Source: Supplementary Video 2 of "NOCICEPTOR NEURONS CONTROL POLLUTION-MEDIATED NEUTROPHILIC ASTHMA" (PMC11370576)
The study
The authors sensitise mice to ovalbumin (OVA), then challenge them through the nose with OVA, with or without fine particulate matter (FPM), and test what pain-sensing (nociceptor) neurons do in the airway inflammation.

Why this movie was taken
It is intravital imaging of the lung of anaesthetised, ventilated mice on day 17, after challenges on days 14–16. Neutrophils are labelled by intravenous anti-Ly6G Alexa Fluor 647 and appear dark on a pale background. The frames carry two labels: Nav1.8WT OVA+FPM (littermate control, first frame) and Nav1.8DTA OVA+FPM (nociceptors genetically ablated, last frame), so the clips seem to run one after the other; whether there are others in between is not known. Spinning-disk confocal, 20X water objective, maximum-intensity projections of z-stacks. Recording lasts 20 min; the printed clock reads 00:00:00:00 in the first frame and 00:20:00:00 in the last, and probably restarts with each clip. Frame interval not stated. The scale bar is unlabelled, probably 20 µm as in the matching figure.

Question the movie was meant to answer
Do the number and movement of neutrophils in the lung depend on nociceptor neurons, and if so how?

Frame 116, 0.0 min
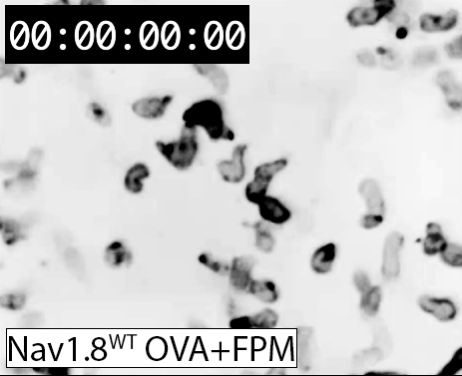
The subject is the mouse lung's neutrophil pool during allergic inflammation worsened by fine particles. In lungs generally, many neutrophils linger in alveolar capillaries narrower than themselves, squeezing through, stopping, crawling on endothelium and, when chemokines call, crossing toward the airspace. Nav1.8-positive nociceptors, mostly vagal, sense irritants and can release neuropeptides that act on vessels and immune cells. Comparing this littermate control with nociceptor-ablated mice asks whether those neurons alter how many neutrophils gather and how they move.

Here, a day after the last challenge, the nociceptor-intact lung already holds many neutrophils, with several dozen Ly6G-labelled cells in one small field. Few are simple spheres: many are elongated, bent or drawn into a narrow tail, as expected of cells crawling or moulded by capillaries; a still cannot separate the two. Several carry Ly6G concentrated at one end, possibly a trailing uropod, or antibody gathered into patches. Some touch in pairs or small groups, the densest near the centre, which could mean clustering or overlap in the projection. Vessels and airspaces are unlabelled, so the empty areas may be alveoli, and I cannot say which cells are intravascular, although intravenous antibody reaches blood neutrophils most readily. Paler cells may lie deeper or bind less antibody.

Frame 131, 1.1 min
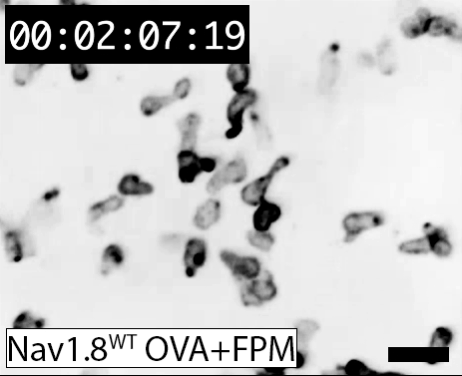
Over these two minutes the nociceptor-intact lung exchanges more than half of its visible neutrophils and holds the rest: about ten of twenty-five labelled bodies are still in place at the end. The held subset stays put while changing shape, as expected of arrested cells: the touching pair right of centre keeps its place as its upper member thins to a long tail. Others on the right disappear and new ones appear near the centre, some between consecutive time points, which suggests release and re-trapping in capillary flow, though leaving the imaged depth would look similar. One right-hand cell probably crawls, shifting about 15 µm if the bar is 20 µm, with a Ly6G-dense tail trailing at 1:17; an early replacement by another cell is possible.

An upper neutrophil enlarges a small bulb at the end of a thin neck, probably squeezing through a capillary narrowing or an endothelial gap; a second cell contacting it could look the same. A file about 32 µm long below the upper crowd and a large, branched, strongly labelled mass lower down are present only at 25 s, perhaps neutrophils packed in transit through vessels. No nociceptor effect can be inferred until the ablated clip.

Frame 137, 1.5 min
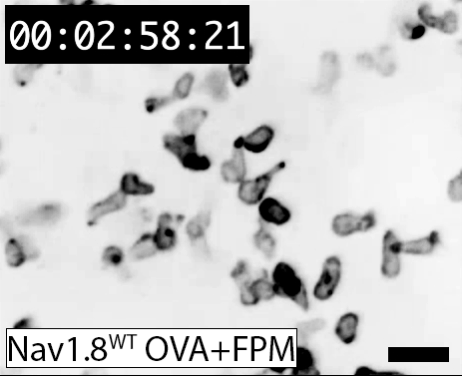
Neutrophils in the nociceptor-intact lung now show directed movement, alongside continued exchange of cells. The upper neutrophil with the thin neck moves its bulk across it: over about 50 s the far bulb grows while the original body shrinks to a small knob rich in Ly6G. This favours one cell squeezing through a constriction over two touching cells, with the knob probably its uropod, although a capillary narrowing and an endothelial gap remain equally possible.

The tailed cell near the centre behaves similarly, its tail thinning and slightly shortening to a Ly6G-dense tip, as if a crawling cell were pulling in its rear. It stays against its strongly labelled partner throughout, so the two remain neighbours while only one remodels. Lower down, two neutrophils appear and remain through the next time point, then a very strongly labelled cell appears against a tapered one. These sudden arrivals suit capillary delivery and trapping better than slow crawling, and overall cell density stays similar.

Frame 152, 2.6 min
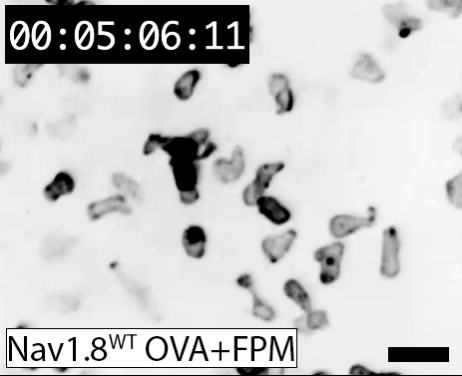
Neutrophils in the nociceptor-intact lung now gather locally while exchange continues around them. Strongly labelled cells near the centre give way within 25 s to a dense mass, which by the next time point is branched and about 25 µm across, if the bar is 20 µm. A neutrophil just below, possibly one that had jumped about 12 µm toward it, ends up touching or overlapping it. Several neutrophils are probably packed at a capillary branch, though aggregated debris could also bind the antibody.

Lower down, the strongly labelled cell leaves its tapered neighbour, and another dense body occupies the spot at one time point only, suggesting repeated capillary delivery and brief arrest. The upper thin-necked neutrophil retracts its Ly6G-rich knob and rounds up, strengthening the case for a single cell with a uropod. A newly arrived cell below the mass stays and gathers Ly6G at one end. The central pair separates by 3:50 and touches again at 5:06, so its contact is intermittent rather than a stable adhesion.

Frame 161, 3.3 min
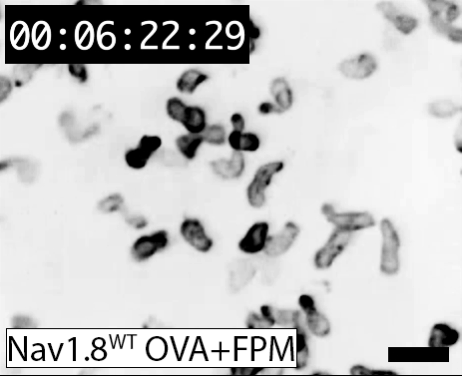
The nociceptor-intact lung now clears its neutrophil crowd within about 75 s on the movie's clock. The branched mass thins, first exposing Ly6G-rimmed cell outlines, then gives way to separate neutrophils and small groups. This favours packed cells over the antibody-binding debris I considered. A second cluster forms just below within 25 s, compacts, and is replaced by a single cell there, with others nearby. Such brief gathering suggests temporary congestion in branching capillaries rather than a sustained swarm, which in other tissues typically lasts much longer, though whether these are the same cells dispersing or replacements is uncertain.

The strongly labelled partner leaves the central pair, and a similar cell appears about 11 µm away, if the bar is 20 µm, beside a pale neutrophil; it either crawled fast or was carried. To the right, the tailed neutrophil extends a process opposite its Ly6G-rich tip, then loses the tip's bright knob, supporting a crawling cell with a trailing uropod.

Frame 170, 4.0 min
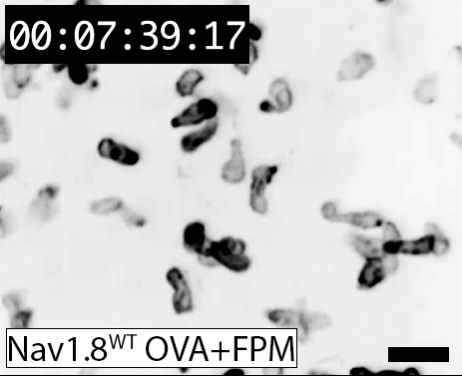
The nociceptor-intact lung forms neutrophil crowds again, now at two new sites. At 7:14 a strongly labelled neutrophil touches a resident cell end to end below the old crowd; by 7:39 several dense cells overlap there. On the right, labelled cells arrive across a straight neutrophil whose pale outline persists beneath them, so some contacts may be overlap in the projection. Crowds that assemble within 25 s at different places suit repeated capillary congestion better than chemotaxis toward one fixed source.

At the old site, the strongly labelled neutrophils turn upright, then leave; the pale neighbour they touched goes from round to pear-shaped, its neck pointing into the vacated space, possibly entering a freed narrow channel.

Between these fast exchanges, retained cells move slowly. The tailed neutrophil extends a pale front about 2 µm, if the bar is 20 µm, while Ly6G gathers again at its rear. Another neutrophil swells a bulb opposite its Ly6G-rich end, probably squeezing through a constriction.

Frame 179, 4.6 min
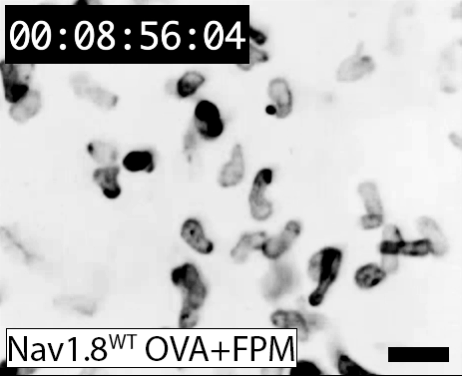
Crowding in the nociceptor-intact lung again proves short-lived, while retained neutrophils keep crawling slowly. The lower crowd is gone by 8:05, leaving one neutrophil in its place; a pale group beside it lasts a single time point. Two overlapping cells just below persist, so neutrophils released from one narrow passage may be held at the next.

The strongly labelled neutrophil left of the central pair shortens and advances about 7 µm in 77 s, if the bar is 20 µm. Its steady shift suits crawling, but its Ly6G-rich end leads, so Ly6G density alone does not identify the rear. The tailed cell still fits the uropod reading: its scattered Ly6G gathers into one cap opposite its slowly extending pale front.

On the right, a neutrophil withdraws its far bulb and ends upright, perhaps choosing another capillary branch. The pear-shaped neutrophil stays put, weakening my suggestion that it was entering a freed channel.

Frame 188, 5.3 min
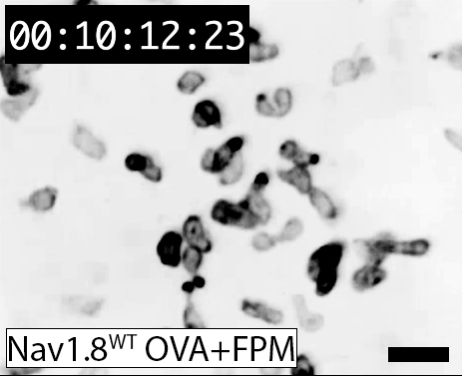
Neutrophils in the nociceptor-intact lung now line up and pinch, as expected of cells queuing in narrow capillaries. Below and left of the centre, a neutrophil becomes a narrow-waisted link between a resident cell above and two Ly6G-dense knobs below; this end-to-end file persists from 9:47 to 10:12, while a very strongly labelled cell arrives beside it. On the right, two rod-shaped neutrophils appear by 9:47, and 25 s later the paler one is waisted. A pale cell near the centre narrows into a dumbbell. Probably rigid nuclei are being forced through constrictions, though two touching cells could look alike.

Retained neutrophils still polarise: left of centre, a compact cell gathers Ly6G at one end and extends a paler front opposite. The tailed cell keeps its Ly6G cap, now on a thin neck, beside a newcomer held for about 50 s. In contrast, the upper neutrophil swells a lobe at its Ly6G knob, so that knob may not be a fixed uropod.

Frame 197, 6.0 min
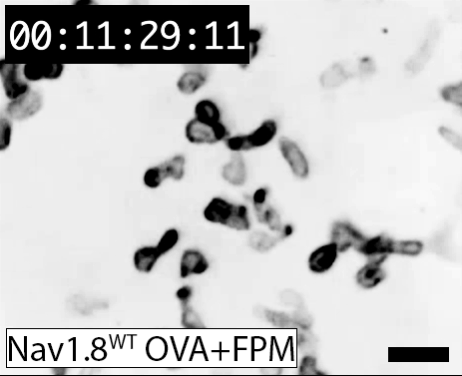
Neutrophils in the nociceptor-intact lung now visibly pass their bodies through narrow points, supporting the pinching I inferred. The pale central dumbbell shrinks one lobe to a tiny Ly6G-dense knob while the other rounds up, so it was probably one cell, with Ly6G gathering at its withdrawing rear. The strongly labelled neutrophil beside the lower file becomes a dumbbell by 11:03, then enlarges its far lobe as its Ly6G-dense near lobe shrinks; dense Ly6G thus marks the emptying end in both.

That file has come apart: by 11:03 the upper resident is gone and the two knobs separate, one staying with the cell below, so they were probably neighbouring cells' ends, not one cell's. The tailed neutrophil advances its pale front and its Ly6G cap follows about 5 µm in 77 s, if the bar is 20 µm, a pace consistent with crawling.

Meanwhile, dense groups above the centre and on the right change membership within 25 s, while the right-hand rod-shaped cell stays, so rapid exchange continues around retained cells.

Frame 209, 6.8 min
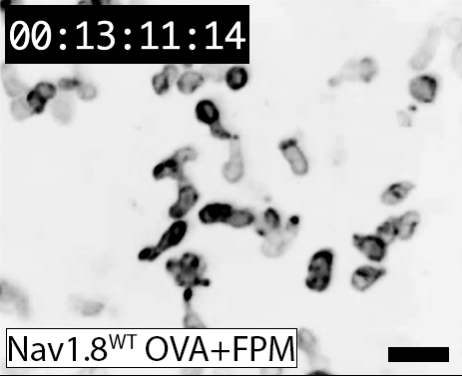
Some retained neutrophils in the nociceptor-intact lung now appear to shuttle back and forth at narrow points. The strongly labelled dumbbell at lower left first shrinks its upper lobe, as before, holds that shape until 12:45, then has most of its bulk in the upper lobe by 13:11. If this is one cell rather than a replacement, it reversed within 25 s, so I was wrong to treat its earlier emptying as passage in one direction.

Nearby, a neutrophil stretches toward the Ly6G-dense knob below it, then rounds up on a thin tether; at 13:11 a lobed, dense group covers the spot, probably newly trapped cells.

Others polarise in place. The straight neutrophil right of centre shortens and gathers Ly6G into a cap within 25 s and keeps it, while the central strongly labelled cell lengthens with one end pale. On the right, the rod-shaped cell leaves by 12:20 and others arrive later, so exchange continues.

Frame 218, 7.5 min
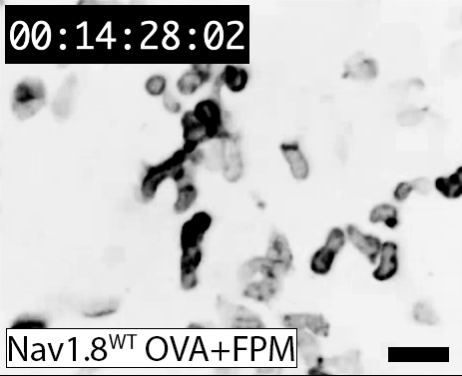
Neutrophils in the nociceptor-intact lung again pack into narrow, branching files, while a few retained cells hold or crawl. The central strongly labelled cells leave their site by 13:37 as dense material joins the lower-left dumbbell. A compact mass lies just below at 14:02, and by 14:28 the dumbbell is gone and an upright file occupies the area. This turnover weakens my reading that one cell shuttled back and forth; overlap or replacement is equally possible.

Also at 14:28, a thin, branched, Ly6G-dense strand about 35 µm long, if the bar is 20 µm, newly reaches the upper neutrophil. Several cells are probably squeezed end to end in connected capillaries, though an aggregate is possible. Lower down, a pale group enlarges after 13:37.

The straight neutrophil keeps its Ly6G cap without advancing, so polarity alone does not mean crawling. Toward the right, a strongly labelled neutrophil elongates and shifts about 6 µm, its Ly6G-rich end behind, consistent with crawling.

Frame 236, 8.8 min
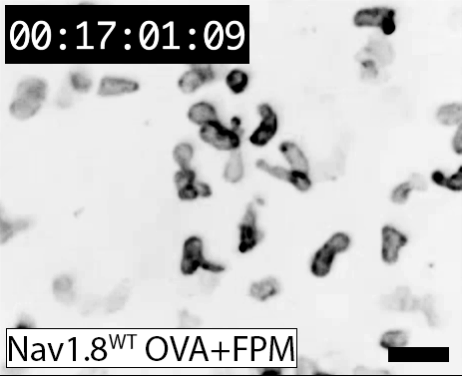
Crowding in the nociceptor-intact lung now lasts longer than I described: the dense upper mass remains from 14:28 to 16:35, then resolves into separate neutrophils by 17:01. That favours packed cells over an aggregate. Its branched strand is gone within 25 s, so the crowd's edge exchanges faster than its core.

Below the mass, a neutrophil arrives across the pale pear-shaped cell at 15:19. Until 16:10 they and their neighbours outline a gap about 12 µm wide, if the bar is 20 µm; cells then refill the left side as the lower right opens. They are probably filling a capillary loop around unlabelled alveolar wall. The lower file branches, compacts and shrinks to one neutrophil with a thin side process.

The straight neutrophil's Ly6G cap condenses to a spot, and a newcomer lodged across its far end by 15:19 extends a thin pale process and stays. To the upper left, a neutrophil stretches a thin tail toward the crowd, then sits apart as a tapered cell, consistent with crawling away.

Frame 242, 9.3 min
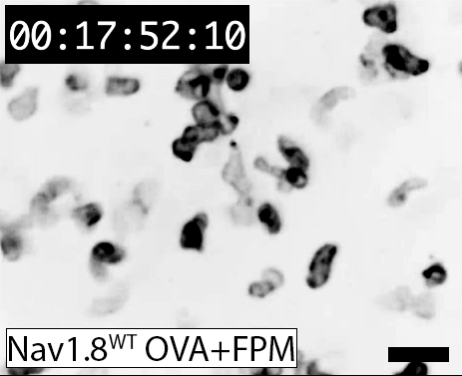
Flow now refills the capillaries around retained neutrophils in the nociceptor-intact lung, while those held cells remodel in place. The pale pear-shaped cell, long parked below the upper crowd, thins its neck by 17:26, and by 17:52 a tiny Ly6G-dense spot marks the neck's end while a pale extension appears on the opposite side. Its body has not shifted, so this is not yet crawling: Ly6G may be gathering at one pole of an arrested cell, and the pale extension could be its own process or another cell touching it.

Elsewhere exchange is faster. At 17:26 several blurred neutrophils line up at lower left, possibly moving during the scan; 25 s later one dense cell remains. Two strongly labelled cells leave the upper crowd, then an oblique file packs in at 17:52, as others appear in the sparse left side. The straight neutrophil and its lodged neighbour persist, but new dense Ly6G across them may be an overlapping arrival.

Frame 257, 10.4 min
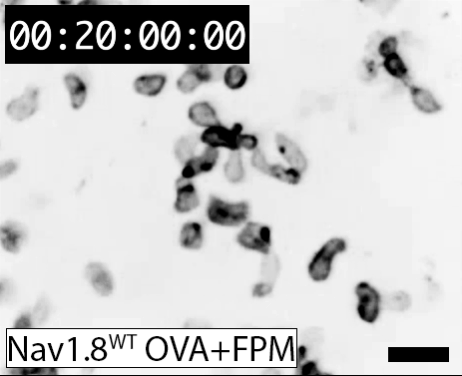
The nociceptor-intact lung ends its 20-minute record as it began, with neutrophils streaming past a few held cells, which sets the baseline for the ablated clip. The left side largely empties by 18:43; then by 19:34 new neutrophils line up below the upper crowd, and by 20:00 a different chain reaches it, as capillary delivery would produce. The crowd's dense core compacts, flattens and shifts slightly but is never lost, so its narrow site probably keeps holding cells. About twenty-five separable neutrophils are visible over these minutes, somewhat fewer than the thirty-five or so at the start.

The pear-shaped neutrophil stays put, and the pale material beneath it stands apart as a rounded body from 18:18, so that was probably another cell. The dense Ly6G over the straight neutrophil was largely an overlapping arrival, since its departure uncovers the pale outline and Ly6G spot.

At upper right, a pale lobe appears by 18:43 and is joined to a Ly6G-dense body by a thin neck from 19:08, probably one neutrophil squeezing forward, though two touching cells remain possible.

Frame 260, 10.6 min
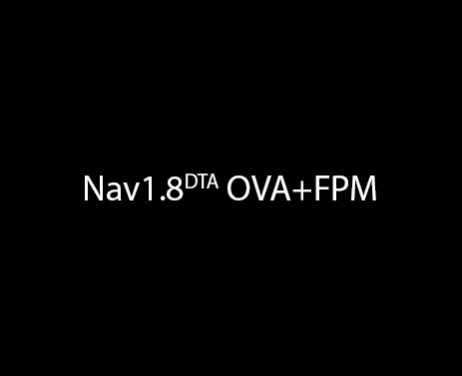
No neutrophils are visible at this point: the title card marks the switch from the nociceptor-intact mouse to a Nav1.8DTA mouse given the same OVA+FPM, so the disappearance of the cells is not a biological event. The ablated recording directly follows the control one, with no other condition shown between them.

In Nav1.8DTA mice, diphtheria toxin A kills Nav1.8-lineage neurons from development onward, so the coming clip shows a lung that has long lacked most of these nociceptors, not one acutely silenced. Other work allows either outcome: in bacterial pneumonia, nociceptors restrained lung neutrophil recruitment and surveillance, whereas in allergic airway disease they promoted inflammation. If they support neutrophil gathering here, the ablated lung should hold fewer cells or shorter-lived crowds; if they restrain it, more cells or faster crawling. Any difference would come from another animal and another field, so it would illustrate a nociceptor effect, not establish one.

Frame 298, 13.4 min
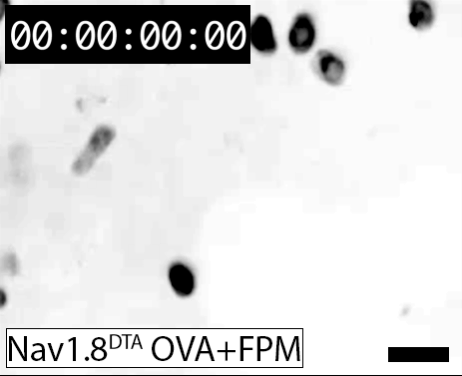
The nociceptor-ablated lung starts its recording with far fewer neutrophils than the control. About six strongly Ly6G-labelled cells and a few faint ones are visible, against several dozen. This fits the prediction that nociceptors support neutrophil gathering, perhaps through neuropeptides that raise chemokines or endothelial adhesion, though none of these is visible here. Strong staining of the remaining cells argues against failed antibody delivery, but a poorly perfused field or a different imaging depth could also leave it sparse.

The cells present are mostly separate, compact ovals. Two near the top have a Ly6G-rich rim around a paler centre, as expected of a surface marker, and no dense crowd like the control's is present. One paler neutrophil is a straight rod about 19 µm long, if the bar is 20 µm, with more Ly6G at one end, so it is probably moulded by a capillary or crawling. A single time point cannot show whether neutrophil movement differs.

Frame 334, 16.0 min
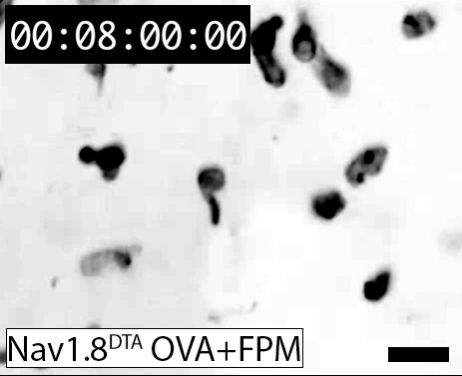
The nociceptor-ablated lung still captures and releases neutrophils, so exchange does not need most Nav1.8-lineage neurons. Visible cells rise from about six strongly labelled ones to roughly twelve in 8 min, so the initial gap from the control narrows but remains wide. A small cluster of about four cells forms below the top neutrophils by 2:40, then loosens by 4:00. A strongly labelled group reaches the left side by 6:00, shifts about 10 µm between 6:40 and 7:20 and is still there at 8:00. Gathering is thus possible here, though it is still small.

Several cells are retained: the top two and the far-right one stay for 8 min, and an end-to-end file under the top-left cell lasts from 4:00 onward, probably lodged in a capillary. The lower oval cell shifts about 6 µm between 0:40 and 1:20 and again by 2:00, if the bar is 20 µm, as its Ly6G becomes patchy; it then holds still until about 3:20 and is gone by 4:40. That start-and-stop suits crawling between arrests, though replacement is possible. From 7:20 a central neutrophil has a thin Ly6G-dense tail, perhaps a uropod. This lung was sampled every 40 s, against about 25 s in the control, so brief visits are easier to miss here.

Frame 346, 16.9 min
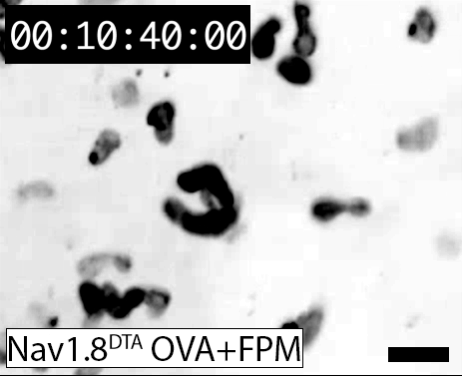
The nociceptor-ablated lung now packs neutrophils into larger groups, so crowding does not require most Nav1.8-lineage neurons. A strongly labelled cell reaches the central tailed neutrophil by 8:40; the group extends to its left, then becomes a C-shaped file about 25 µm across by 10:40, if the bar is 20 µm. Several cells are probably lodged around a capillary loop, with the tailed cell displaced or hidden. A second group appears below the retained pale curved neutrophil by 10:00 and lengthens within 40 s. With roughly twenty cells visible, the gap from the control narrows.

Retained cells also change shape. The right-hand compact neutrophil extends a process, then becomes a waisted dumbbell, its Ly6G-rich end staying in place, probably squeezing through a constriction. The far-right cell gathers Ly6G into a spot without advancing. The file under the top-left cell loses its lower part by 9:20, so trapping there was temporary.

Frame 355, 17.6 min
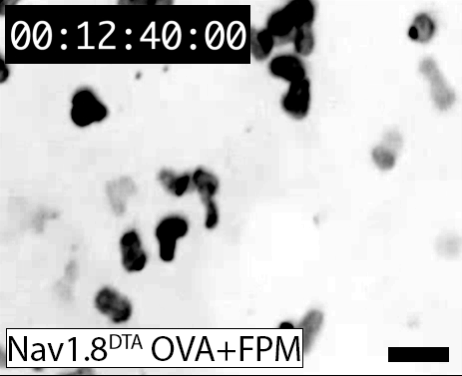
The nociceptor-ablated lung clears its neutrophil crowds within about 80 s and forms others elsewhere, so quick turnover of crowds also does not require most Nav1.8-lineage neurons. The C-shaped file loses its upper dense part by 11:20 and its lower arc by 12:00. This uncovers two neutrophils that stay in contact through 12:40, one with a thin Ly6G-dense tail. It is probably the earlier tailed cell, hidden rather than displaced. The lower-left group shrinks to one oval cell, while the top group adds dense cells and extends downward around a persistent waisted neutrophil. A large, strongly labelled body arrives at upper left by 12:00 and stays, the start of a new gathering there.

The right-hand dumbbell is replaced at 11:20 by a smeared streak about 30 µm long, if the bar is 20 µm, and is gone by 12:00. It was probably released and swept along a capillary during the scan, though a different passing cell is possible.

The far-right neutrophil keeps its Ly6G spot in place. At left, a pale cell's Ly6G cap spreads along its body before the cell disappears, so that polarity was reversible.

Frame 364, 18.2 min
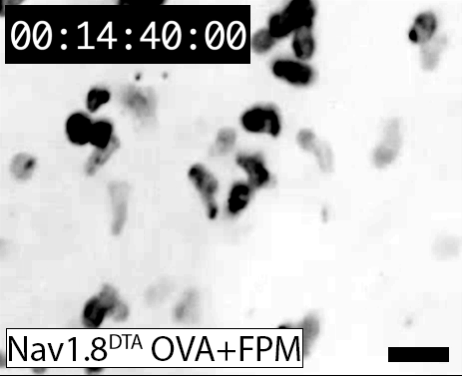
The nociceptor-ablated lung combines steady neutrophil crawling with rapid capillary exchange, so neither needs most Nav1.8-lineage neurons. The lowest cell of the top group detaches by 13:20, rounds up and shifts left and downward in similar steps, about 14 µm in 2 min if the bar is 20 µm. Its regular pace favours active crawling over release into flow. At upper right, a pale elongated neutrophil shortens and moves about 9 µm toward the spotted resident, touching or overlapping it by 14:00, while the resident keeps its Ly6G spot.

Exchange is faster lower down: two strongly labelled cells give way at 13:20 to a partly smeared file, which vanishes within 40 s, probably carried onward. The tailed cell holds its place with a Ly6G-dense tip, but its partner is gone by 14:40, when two dense cells lie on its other side. At upper left, the dense body already held there at 12:40 shifts a few micrometres downward and is seen by 14:00 as a touching pair with a third cell beside it. That crowd therefore builds on retained neutrophils rather than assembling all at once.

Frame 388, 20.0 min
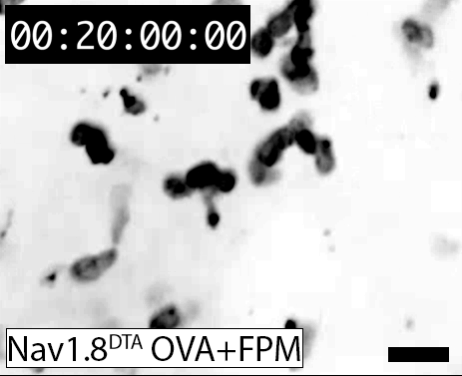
The nociceptor-ablated lung ends with neutrophils still arriving, crawling and crowding, and is now only slightly sparser than the control at its end: about twenty-one separable cells against twenty-five. The deficit seen at the start has mostly closed, so this field does not show a lasting shortage of neutrophils, and one field per genotype cannot establish an effect on number or movement.

The tailed neutrophil keeps the place it has held since 7:20, its Ly6G-dense tip becoming a knob on a thin neck. Others lie across its opposite end by 16:00, leave by 18:00 and are replaced by 20:00, so it is probably lodged at a capillary junction that repeatedly traps passing cells. At upper left, a dense pair also persists, turning from level to oblique.

Thin curved streaks near the centre at 16:00 are probably cells or fragments swept along during the scan; by 20:00 a file about 28 µm across, if the bar is 20 µm, has packed nearby. Between them, a strongly labelled neutrophil drifts left until 17:20, then returns from 18:40 in steps of up to about 8 µm, so it probably crawls and reverses, though replacement is possible. The far-right resident finally spreads its long-kept Ly6G spot, so that polarity was reversible too.

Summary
Neutrophils in the lung are probably delivered by blood flow into narrow capillaries, where some are held, squeeze through or crawl, and others pass on. In the nociceptor-intact lung, about thirty-five separable Ly6G-labelled cells were present at 0:00 and about twenty-five near 20:00. Many came or went within about 25 s, while others stayed for minutes, polarised and crawled a few micrometres per minute. Crowds assembled and dispersed, for example around 7:39, and from 14:28 an upper mass kept a dense core to 20:00, although its members changed.

After the title card, the nociceptor-ablated lung began with about six strongly labelled cells, rising to roughly twelve by 8:00 and twenty by 10:40, then levelling off. It also formed and cleared crowds (10:40 to 12:00), retained cells for minutes, showed probable slow crawling (12:40 to 14:40) and ended with packed files at 20:00. Vessels and airspaces were unlabelled, so location inside capillaries is inferred, as is the identity of some cells across time points. Distances assume a 20 µm bar.

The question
The movie answers partly. Neutrophils were much sparser without Nav1.8-lineage neurons at 0:00 of each clip, which fits nociceptors supporting accumulation, as in house-dust-mite inflammation, where ablating TRPV1-lineage nociceptors lowered airway neutrophils (PMC8783686). But the gap mostly closed, to about twenty-one against twenty-five at the end, so its size depends on when one counts. Part of the ablated field, towards the lower right, stayed almost free of cells, perhaps airspace or unperfused tissue, and could lower the count.

For movement, no clear difference is visible: crawling, arrest, exchange and crowding occurred in both. The control was sampled about every 25 s and the ablated lung every 40 s, but over matched intervals of about 80 s, a labelled cell lay within 3 µm of an earlier one's position in about 42% of cases in both. Over 4 min it was 24% in the control and 30% in the ablated lung, too small a gap to interpret from one field. This measures holding in place, not speed. Ablated-lung cells also looked larger and more saturated, so staining strength should not be compared. With one field per genotype, unknown perfusion and no unexposed control, the movie cannot establish causation or show how nociceptors would act.

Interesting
First, Ly6G gathers into caps that often mark a withdrawing end but sometimes lead, stay on stationary cells or spread again. They could be reversible uropods, or antibody-driven clustering of Ly6G. I am confident in the redistribution, not its cause. Fab fragments or a Ly6G-reporter mouse, with a uropod marker, would separate these.

Second, certain sites repeatedly trap cells: the upper crowd in the control, and the tailed neutrophil's position in the ablated lung (7:20 to 20:00). Narrow junctions, local adhesion or a held neutrophil acting as an obstacle could explain this. After kidney injury, neutrophils line up as trains in lung capillaries and impede flow (PMC12077900), so obstruction is plausible. I am moderately sure of the recurrence. Labelled plasma and endothelium, with integrin blockade, would test it.

Third, neutrophils increased in the ablated lung, roughly tripling by 10:40, while the control drifted down. Changing perfusion, delayed recruitment or a response to imaging are possible; I am fairly sure of the rise in this field, unsure of its meaning. Longer baselines, several fields, reduced illumination and simultaneous flow measurement in both genotypes would help.

